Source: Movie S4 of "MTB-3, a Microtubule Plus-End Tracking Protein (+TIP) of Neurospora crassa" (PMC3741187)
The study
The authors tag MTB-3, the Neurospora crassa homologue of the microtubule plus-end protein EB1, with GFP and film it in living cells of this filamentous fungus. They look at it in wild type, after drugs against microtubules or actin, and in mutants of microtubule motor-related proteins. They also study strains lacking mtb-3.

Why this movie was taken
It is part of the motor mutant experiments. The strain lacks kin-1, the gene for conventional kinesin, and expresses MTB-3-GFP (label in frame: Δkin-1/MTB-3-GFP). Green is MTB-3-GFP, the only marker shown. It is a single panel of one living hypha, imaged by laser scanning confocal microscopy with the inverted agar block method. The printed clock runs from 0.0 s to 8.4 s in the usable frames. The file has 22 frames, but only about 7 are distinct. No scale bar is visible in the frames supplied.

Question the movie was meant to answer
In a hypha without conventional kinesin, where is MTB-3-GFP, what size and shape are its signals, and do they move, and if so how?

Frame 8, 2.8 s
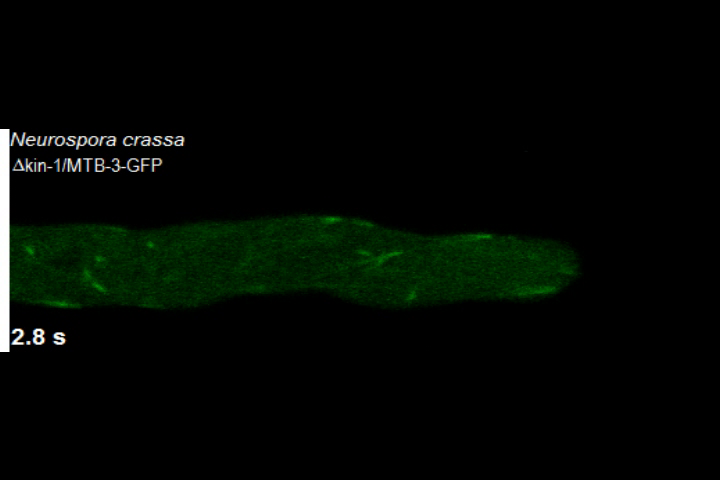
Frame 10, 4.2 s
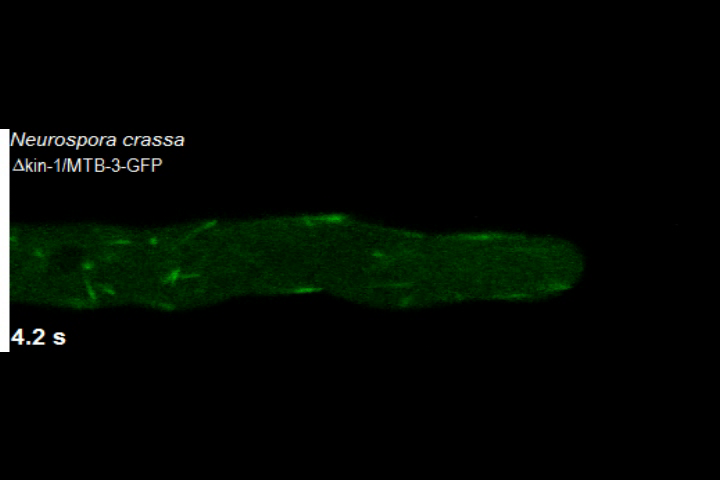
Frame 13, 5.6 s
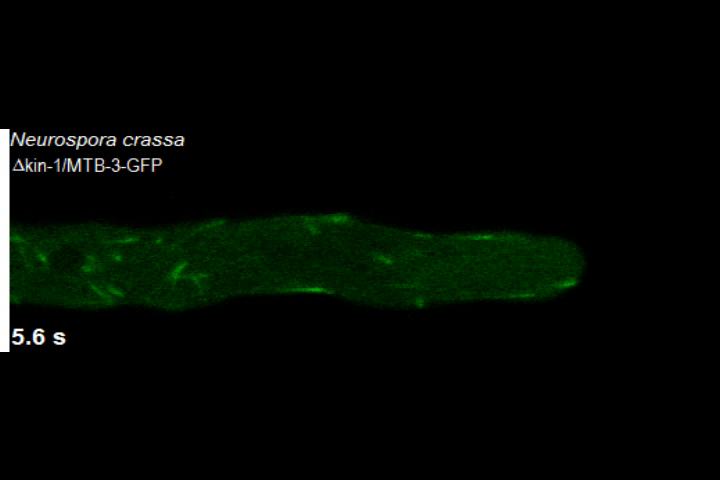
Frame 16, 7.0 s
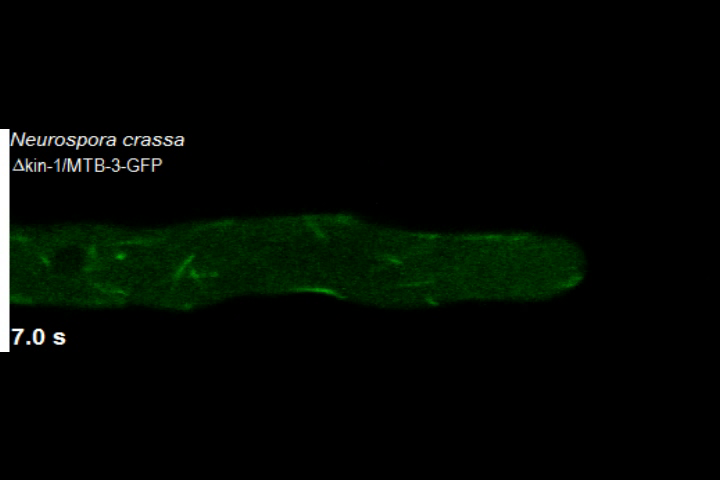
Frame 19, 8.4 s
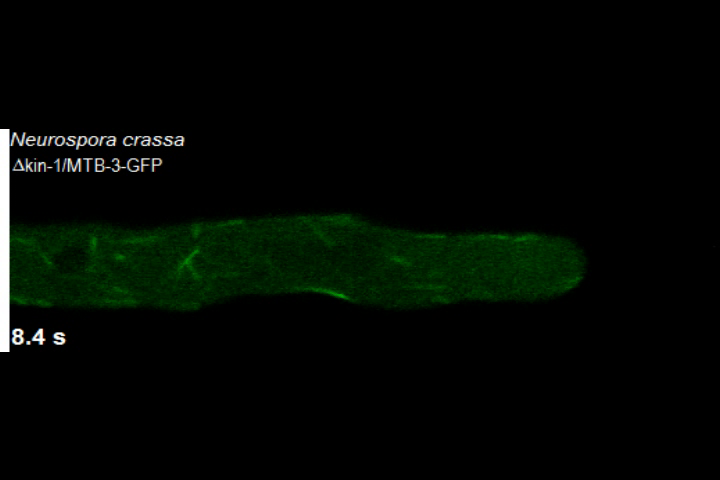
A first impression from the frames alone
A growing microtubule bends toward a wall that recedes from it, which suggests cortical attachment rather than deflection. Seen: the MTB-3 streak lies nearly straight along the narrow flank at 4.2 and 5.6 s. By 7.0 s its front curves outward with the widening wall, and at 8.4 s it still hugs that wall. A wall can deflect a stiff filament only when it stands in the filament's path. Here the wall turns away, so an unattached, straight microtubule should leave the cortex and enter the cytoplasm. Inference: lateral tethering, cortical capture or motor pulling at the membrane may hold the growing end, and this would not need conventional kinesin. The earlier notes called it deflection, which does not fit this geometry well. Pre-existing curvature, tracking along an older cortical microtubule, or confinement by dense cytoplasm could also bend it. The front advances most between 5.6 and 7.0 s, as the bend forms, and hardly after that, so a pull or a release is possible.

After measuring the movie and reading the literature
Microtubule tip follows a wall bending away
In one fungal thread lacking one motor protein, one growing microtubule end followed the cell edge around a bend where the edge turns outward, instead of running straight on into the cell; what guided it was not tested.

What is missing comes first: no movie here shows MTB-3 together with tubulin or with the membrane at single-end resolution, and too few outward bends were available to count how often ends leave the edge. The cause is therefore untested.

Microtubules are stiff, so the path a growing end takes when the cell edge turns away hints at what guides it. In this one delta-kin-1 hypha the lower edge is nearly flat at a narrow region, then slopes outward by 17-20 degrees. One MTB-3-GFP streak lies along the flat part at 4.2 s. As its front passes the turn, its front-half angle goes from -3 to 18 degrees, like the wall. At 7.0 and 8.4 s the front stays within about 1 px of the edge, while a straight extension of the shaft would lie 6-8 px inside. Drift is 0.2 px or less. The bend is seen, and plain deflection does not fit, because the wall recedes.

The claim that the end jumps as the bend forms and then stalls is wrong: the front moves 12, 12 and 8 px per interval. Some measurements count against a firm hold on the wall. The rear lies 2-4 px inside the edge, and at 8.4 s the streak shifts inward by 1.4 px at x=340 and straightens somewhat.

Counting all tracked events, clear wall-following occurs in 2 of 6: this streak and 1 of 5 tracks in one dynactin-mutant hypha (wall-parallel scatter 0.81 px, straight 1.57 px). The other four are a nearly straight path, one that ends 4 px inside, one too short, and one bending alongside the wall about 7 px inside, where a straight fit does slightly better. Wild-type TIRF gives no clear repeat, wild-type confocal is too slow, and the file offered as the mtb-3 deletion is the wild-type tubulin movie.

By inference I favour steering by existing peripheral filaments and cytoplasm (about 50%) over lateral cortical attachment (about 25%). If attachment were right, this one event would not need conventional kinesin; dynein is not excluded.

The source paper gives only comet length and speed for this strain; Fig. 4E is a different hypha. The nearest opened Neurospora work reports microtubule arrays 'cutting corners' in microchannels. What is left as new is two single-end examples. The deciding test is two-colour imaging at several frames per second over many outward bends.

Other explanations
1. Lateral attachment of the end or new lattice to the cortex, about 25%. For: the front stays within about 1 px of a receding edge, 6-8 px from straight; track C in ro-3: comet angle 12.5 to 25.5 degrees, wall 11.0 to 27.5, rms 0.81 px wall-parallel against 1.57 px straight. Against: 2 of 6 tracked events only; track B leaves the edge by 3.6-4.2 px later and track A fits a straight line better (1.31 against 1.51 px); the streak shifts 1.4 px inward at 8.4 s; closeness is not contact at this resolution. Dynein is not excluded: ro-3 is a point mutation.
2. Motor pull or release as the bend forms, about 5%. Against: front steps 12, 12, 8 px.
3. Plain deflection by an obstructing wall, about 3%. Against: the wall recedes.
4. Pre-curved filament, or a path curving in depth projected on one plane, about 15%. For: single optical plane; streaks at many angles; slight change of shape at 8.4 s. Against: coincidence with the edge to about 1 px.
5. Drift, wall movement or splice, under 2%. Against: drift 0.2 px or less, static edge.

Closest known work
Nearest opened: PMC6613077 (Held et al. 2019; passages; figures and movies not seen). Same: microtubule paths at hyphal bends in N. crassa. Differs: reports 'cutting corners', an array skewed by the Spitzenkoerper trajectory, for the population, not single ends, and no motor mutants; nearly the opposite tendency.
PMC4790857 (Kent et al. 2016; passages opened): in LLC-PK1 cells microtubules bend unobstructed through dynein forces against transient pinning points, and a bend near the tip can redirect growth. Same: bending without an obstacle. Differs: animal cells, no receding wall.
PMC5399970 (not opened): review of plus-end links to the mammalian cortex.
PMC6080947 (not opened): yeast Num1-dynein cortical sliding.
PMC3741187 (source, opened): no report.
Left as new: only two single-end examples (one delta-kin-1, one ro-3) of following an outward-turning hyphal edge.

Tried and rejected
The first wall detection (rows from y=290) missed the streak and part of the edge; replaced (redone as 15 and 36). S3 looked like several repeats in the kymograph; trajectory fits cut this to one: A nearly constant slope (21.5 to 22.9 degrees), straight fit better; B late angle 1.7 degrees against wall 9.6, 3.6-4.2 px inside; D 8 points, angle 31.6 against wall 11.2; E straight fit slightly better. S2 as a wild-type test: TIRF sees the surface facing the glass, so it is weak. S5 as a no-MTB-3 comparison: unusable, labelled wild type and identical to S6. Pull or release from speed: rejected. Nine literature searches found no report of single plus ends following an outward hyphal bend; only open titles and abstracts are covered.

